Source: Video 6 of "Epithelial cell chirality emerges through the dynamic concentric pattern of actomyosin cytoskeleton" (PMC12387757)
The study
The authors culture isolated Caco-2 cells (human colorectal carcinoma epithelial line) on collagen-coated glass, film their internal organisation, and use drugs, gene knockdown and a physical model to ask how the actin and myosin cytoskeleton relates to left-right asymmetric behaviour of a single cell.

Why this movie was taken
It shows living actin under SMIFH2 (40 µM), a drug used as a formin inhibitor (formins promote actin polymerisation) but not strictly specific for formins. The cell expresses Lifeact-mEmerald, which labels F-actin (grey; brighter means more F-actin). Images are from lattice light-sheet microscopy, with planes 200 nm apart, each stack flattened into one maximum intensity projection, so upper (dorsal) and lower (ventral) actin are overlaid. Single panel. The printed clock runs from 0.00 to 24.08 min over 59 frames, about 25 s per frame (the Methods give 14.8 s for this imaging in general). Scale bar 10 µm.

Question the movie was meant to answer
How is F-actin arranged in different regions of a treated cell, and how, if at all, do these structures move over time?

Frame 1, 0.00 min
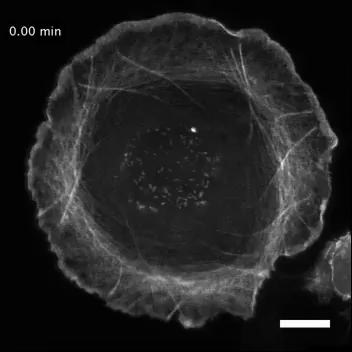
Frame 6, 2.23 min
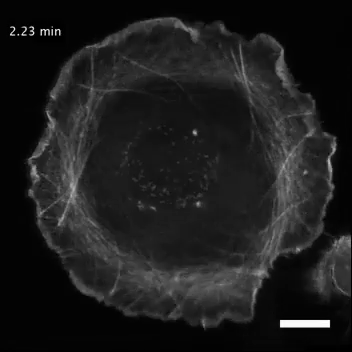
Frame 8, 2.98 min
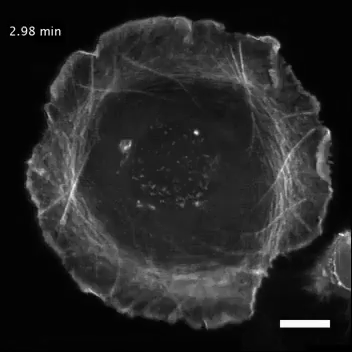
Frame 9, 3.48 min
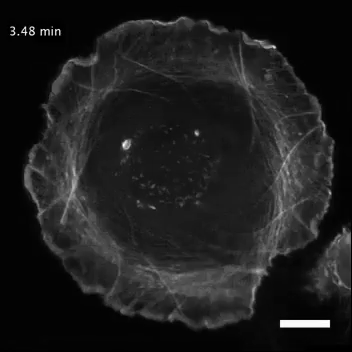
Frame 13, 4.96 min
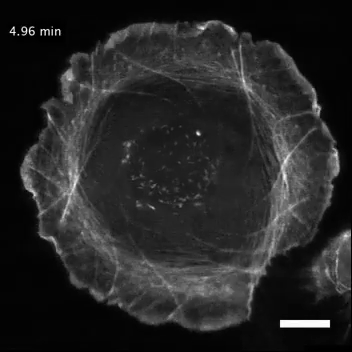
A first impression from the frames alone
The clockwise turn of the central dots slows at about 7 min while their translation away from the contracting left side begins. Seen: the dots turn about 17° clockwise in all, at about 1.1° per min until 6.70 min and about 0.6° per min afterwards. A shift toward the right side of the cell is first measured at 7.20 min and reaches about 2.5 µm. Over the movie the left ring junctions move inward by a similar 2–3 µm. Inference: turn and shift together equal one rotation about an off-centre pivot roughly 8 µm below the dot centroid (2.5 µm divided by 0.30 rad), so the dots need not spin about their own centre. One-sided ring contraction may push or drag the central cap and convert swirl into drift. The rate change rests on few points and on projected images.

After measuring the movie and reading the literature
Actin dots slow their turn and drift sideways
In one drug-treated gut cell, actin dots over the centre first turned clockwise almost in place, then from about 6 minutes turned at half the speed and slid about 2 micrometres to the right; why this happened is untested.

Limits first: this is one event in one cell, the coupling of slowing with drift was found in 0 of 4 other movies, and no test of cause was possible because the movie is projected and has no nuclear or myosin marker.

What is seen is solid. In Video 6 a field of actin dots lies inside a broad actin ring. Tracked over 57 of 59 frames on the printed clock, it turns 16.6 deg clockwise, at 1.09 deg/min until 6.7 min and 0.52 afterwards. A break at 5.7 min (CI 4.4-6.8) fits far better than a line or quadratic. The field also moves 2.2 um right, from about 4-6 min, and 0.9 um down, mostly after 15 min. Masking debris changes little and a synthetic steady turn is recovered as steady. Fixed references for stage drift were incomplete; they make drift unlikely for the rightward shift but are weaker for the downward one.

The reader's single off-centre pivot does not hold. The field first spins within 1.5 um of its centre, then about a point roughly 13 um away. Any turn plus shift has a pivot, so this is description only.

The reader's cause, contraction on the left, is not excluded. For it: the left edge advances 2.6 um, left inward flow rises and the lower-left edge moves early. Against it: in the mid bands the edge starts after the dots' best-fit onset, with overlapping errors, and clockwise flow falls in 8 of 8 ring sectors, so swirl is not simply converted to drift. The largest radial change is a lasting loss of inward flow in 2 of 8 sectors, right and lower right. I therefore favour, at about 45%, a weakening and unbalanced ring. Evidence against my reading: upper-right inflow recovers, bottom inflow stays strong without upward drift, one inner annulus speeds up again, and sector speeds have no error bars.

Chance is a serious rival (30%). In Figure 6-video 2 rotation is very unsteady and the nucleus is displaced while turning fast, opposite to the claim.

The paper (opened in passages) reports clockwise blobs and centripetal flow, shows what appears to be this cell only as time averages, and says nuclei rotate about their own centre. Several other figures stayed unopened when calls ran out. What is new is the time course and the drift in this one cell, a new case of unsteady nuclear and cap motion. Dots as microvilli, and as marking the nucleus, remain assumptions.

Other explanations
1. One-sided contraction at the left pushes or drags the cap (first reader): about 20%. For: left edge +2.6 um against right +0.4; correlation with the dot shift 0.98; left inward flow rises; the 195-225 px band of the left edge advances from about 2 min, before the dots, which favours it. Against: two ramps correlate trivially; in the mid bands the edge starts at 6.7-7.7 min, after the dots' best-fit 5.6 min, though errors overlap; spin falls in all 8 ring sectors, so it is not simply converted; the larger radial change is on the right.
2. Ordinary unsteadiness of rotation with a coincidental drift: about 30%. For: 1 event, 0 of 4 repeats, very unsteady rotation in Figure 6-video 2 with displacement during fast turning. Against: nothing decisive; the two onsets lie within error of each other, but one event cannot show linkage.
3. Artefact (stage drift, debris, clock, dim frames, cap tilt in projection): about 5%. Debris, clock and registration tests pass; drift references are incomplete and tilt is untested.
4. One fixed off-centre pivot throughout: rejected.

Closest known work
PMC12387757 (source; opened, passages): nearest. Same cell type and probably the same cell; clockwise blobs and centripetal clockwise ring flow, time-averaged about a fixed centre. Left as new: the within-movie rate change, the drift, the moving pivot, and the loss of inward flow in 2 of 8 ring sectors.
PMC6237597 (opened, passages): nuclear rotation in Caco-2 apparently driven by actomyosin in forming monolayers; no turn-to-drift event in the passages read.
PMC7295813 (abstract only): competing actomyosin forces decide central or off-centre position of a nucleus-like cluster in droplets; no rotation.
PMC8043254 (abstract only): retrograde dorsal actin flow moves nuclei in migrating fibroblasts; no chiral turn.
PMC3972233 (abstract only): nuclear oscillation in patterned glioma cells; translation.
PMC6432717 (abstract only): circular and swirling actin in confined cells; no cap drift.
My searches for work on nuclear rotation with translation in isolated fibroblasts returned nothing on target, which does not show that none exists.

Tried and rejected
Rejected: a constant pivot; debris capture and clock artefact; cap-only slowing. Not rejected: left-side pulling, chance coincidence, cap tilt. Measurements not used: local tracks of ring junctions, which follow flowing material (7-9 um); the 2-7 um polar annulus, whose later negative speeds are expected from translation about a fixed centre; one failed edge fit in the 140-165 px band at level 0.3 (the other two levels there give onsets 9.9 and 7.5 min); right-fibre and neighbour drift references of poor quality. Tests needed but not possible here: single z planes, nuclear and myosin markers, more cells, and a synthetic control or error bars for sector flow (no calls left).

